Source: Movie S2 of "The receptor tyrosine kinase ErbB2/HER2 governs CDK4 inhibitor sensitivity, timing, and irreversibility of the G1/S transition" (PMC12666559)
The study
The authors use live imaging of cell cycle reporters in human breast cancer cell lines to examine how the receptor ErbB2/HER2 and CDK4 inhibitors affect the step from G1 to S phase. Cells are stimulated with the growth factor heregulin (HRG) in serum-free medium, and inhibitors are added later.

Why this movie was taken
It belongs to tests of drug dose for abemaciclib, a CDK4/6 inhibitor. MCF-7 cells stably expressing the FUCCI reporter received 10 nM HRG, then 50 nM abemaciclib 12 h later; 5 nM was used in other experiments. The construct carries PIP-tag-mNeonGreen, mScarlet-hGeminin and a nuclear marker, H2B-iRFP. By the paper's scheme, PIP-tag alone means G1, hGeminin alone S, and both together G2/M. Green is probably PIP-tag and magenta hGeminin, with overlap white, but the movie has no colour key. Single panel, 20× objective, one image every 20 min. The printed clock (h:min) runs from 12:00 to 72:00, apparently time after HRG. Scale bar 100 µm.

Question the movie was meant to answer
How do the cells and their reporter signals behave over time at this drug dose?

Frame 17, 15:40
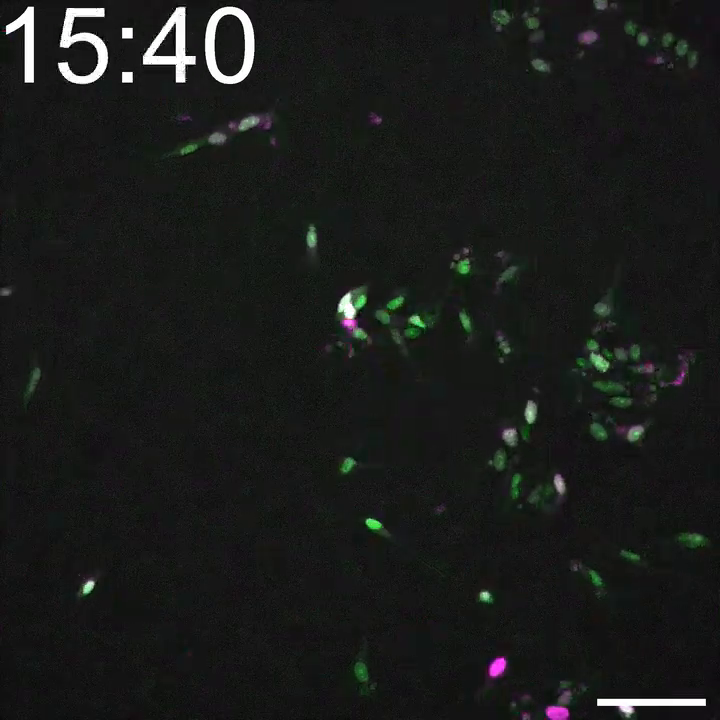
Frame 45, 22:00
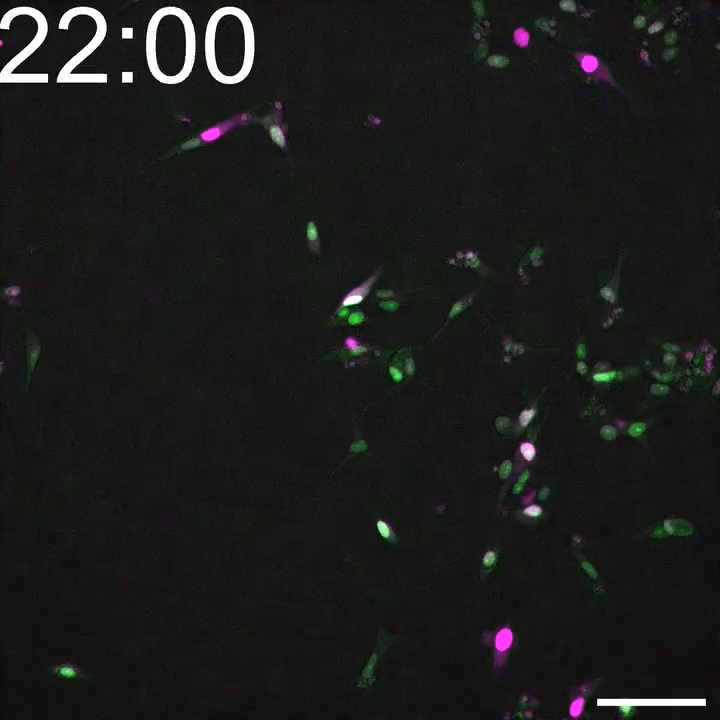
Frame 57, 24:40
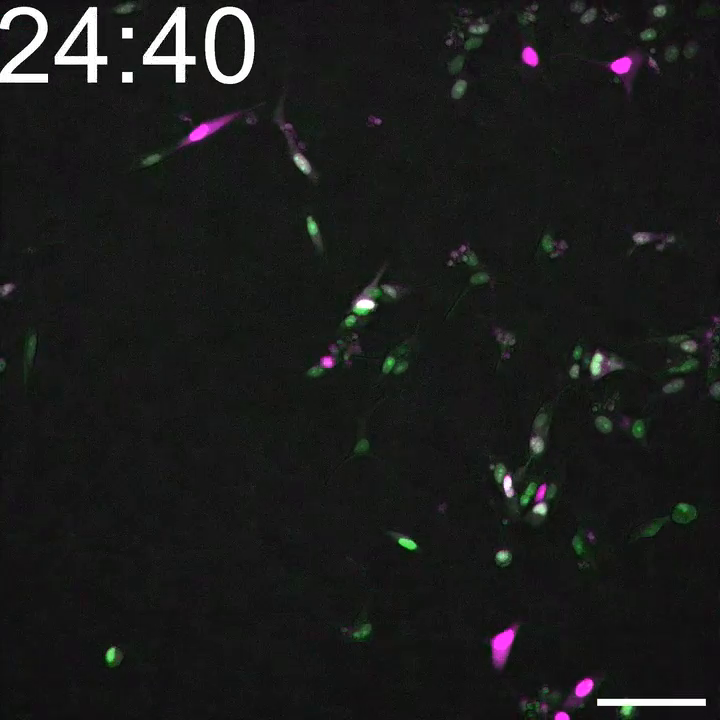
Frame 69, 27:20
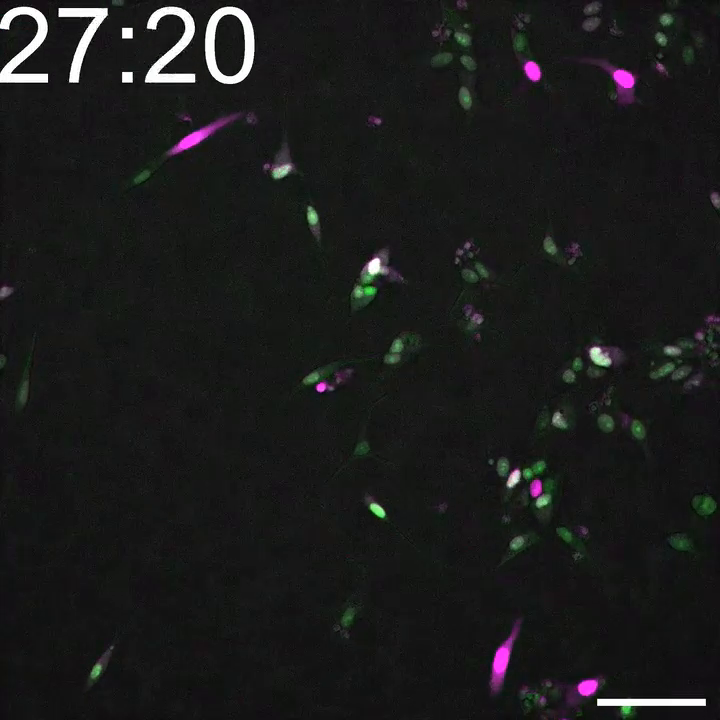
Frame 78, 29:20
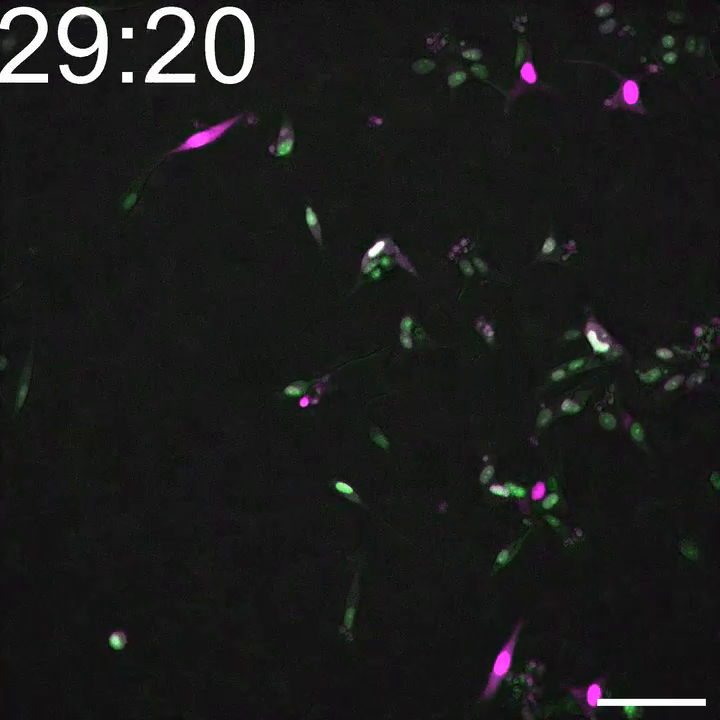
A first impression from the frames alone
One cell stays hGeminin-only for about 47 h, then loses hGeminin without dividing. Seen: PIP-tag is lost by about 14:00 and hGeminin stays bright until about 60:00. From 61:20 it fades over roughly 3.5 h in a single intact nucleus, with no rounding and no paired daughters. Sister-forming cells in the same field lost hGeminin within 20-40 min, at rounding. Known: CDK4/6 inhibition can trigger APC/C reactivation without mitosis in S/G2 cells. Inference: this is mitotic skipping into a 4N G1-like state after a very long S/G2. PIP-tag stays weak afterwards, so a failing cell or reporter shutdown remains possible.

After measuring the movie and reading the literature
One cell loses its S-phase marker without dividing
In a breast cancer cell culture given a CDK4/6 blocker, 1 of 6 followed cells kept a marker of DNA copying on for about two days and then lost it over hours without dividing, a fate already published for such drugs.

The observation is real, in 1 of 6 cells. A spread cell near the lower edge is just entering S phase when abemaciclib is added: both reporters are on at 12:00 and PIP-tag is down by about 14:00-16:00. It stays hGeminin-only for about 49 h. hGeminin then disappears in one intact nucleus, with no rounding and no daughters. All 20-minute time points are present and other nuclei keep steady brightness.

The other five interior hGeminin-only cells in this field lasted 16-24 h and then rounded; the four with usable traces lost the signal in under an hour. In Movie S1, with a different inhibitor, all five cells followed closely also rounded, one after 33.6 h.

Two corrections. The nucleus is clipped on display until 61:00; cytoplasmic signal suggests that decline began near 55 h, and the visible fade is a faster late phase with a half-life near 1.15 h. And PIP-tag recovery is uncertain: raw green falls with magenta, and a small rise appears only after subtracting an assumed bleed. The nucleus does end dim green rather than magenta, but fainter than most G1 nuclei.

The tests that would settle the meaning are an H2B trace, DNA content, an APC/C or CDK2 readout, and untreated cells. None can be run on these files. The most likely reading, about 55%, is exit from S/G2 without mitosis through returning APC/C-Cdh1 activity: the loss steepens at 61 h and is much slower than at rounding. A failing cell or silenced transcript, about 30%, explains the slow early decline and weak green. APC/C activity, 4N content and any effect of the drug are inferred.

The source paper does not report it. Movie S2 is cited only for cell death, and its inhibitor plots include only cells scored as passing M/G1. Drug-free Fig. 1E has at least one cell with an S phase of roughly 40 h, so the delay need not come from the drug.

The fate itself is published. Cornwell and colleagues report APC/C reactivation without mitosis under CDK4/6 inhibition, including a video described as an MCF7 cell. Slow geminin loss during mitotic bypass is also published, as are S/G2-to-G1 conversions after CDK4/6 inhibitor washout. What remains is the delay, about 49 h against a published median of about 15 h, in one cell. That is too little to carry a claim, so interest is low.

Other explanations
1. Failing cell or silenced reporter transcript (about 30%). For: slow early decline, weak green afterwards, raw green falling with magenta; the three tags share one transcript. Against: the fall steepens, and the nucleus and cell body stay intact to 72:00. Deciding test, not possible here: H2B-iRFP trace.
2. Loss set off by contact with the small green neighbour, which lands at 54:40-56:20 as the slow decline begins (about 8%). One coincidence; it cannot be tested.
3. Missed mitosis or swap with that neighbour (under 4%). Both nuclei are separately visible throughout.
4. Focus, bleaching or display scaling (under 3%). Other nuclei are steady. Clipping does hide the start of the fall.
Within the main reading, S or G2 as the point of exit cannot be told apart. Green in the clipped nucleus rises from 37 to about 52 from about 42 h, as it does late in dividers, which may be weak G2 or bleed.

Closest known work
Nearest, PMC10338338 (passages opened; videos not opened): under mitogen loss or CDK4/6 inhibition, up to 15% of post-restriction MCF-10A cells lose CDK2 activity and reactivate APC/C without mitosis, ending 4N with low pRb. Supplementary Video 4 is described as one MCF7 cell given CDK4/6i in S/G2. Same: cell line, drug class, loss of mitosis. Differs: median exit clock about 15 h against about 49 h here, HRG medium, and it has CDK2 and DNA readouts that this movie lacks. Left as new: only the long delay, in one cell.
PMC12316910 (passages opened): geminin lost within 30 min in normal mitosis but over more than 4 h in bypass after DNA damage or Nutlin, RPE1. Same kinetic contrast, other trigger.
PMC8922273 (passages opened): S/G2-to-G1 conversions in RPE1-FUCCI after washout of prolonged CDK4/6 inhibition, p53 dependent. Here the drug was, as far as described, still present.
PMC10692125: search hit only.

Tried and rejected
- Fade starting at 61:20: rejected; clipping hides a slower earlier fall.
- Global bleaching or focus loss: rejected. Missed division: rejected.
- Clear PIP-tag return: not established; raw green falls and the corrected rise depends on the bleed factor. The automatic green box in a check mostly caught the neighbour, and tracker areas after about 64:00 are unreliable; neither was used.
- Second example in Movie S1: none clean. One cell at the top border dims out of focus and is ambiguous.
- Trace D in a check jumps to a neighbour; its fate was taken from the images. The bottom-border cell in S2 was left out because it is at the edge.
- Abemaciclib or MCF-7 FUCCI literature: nothing closer in two searches.

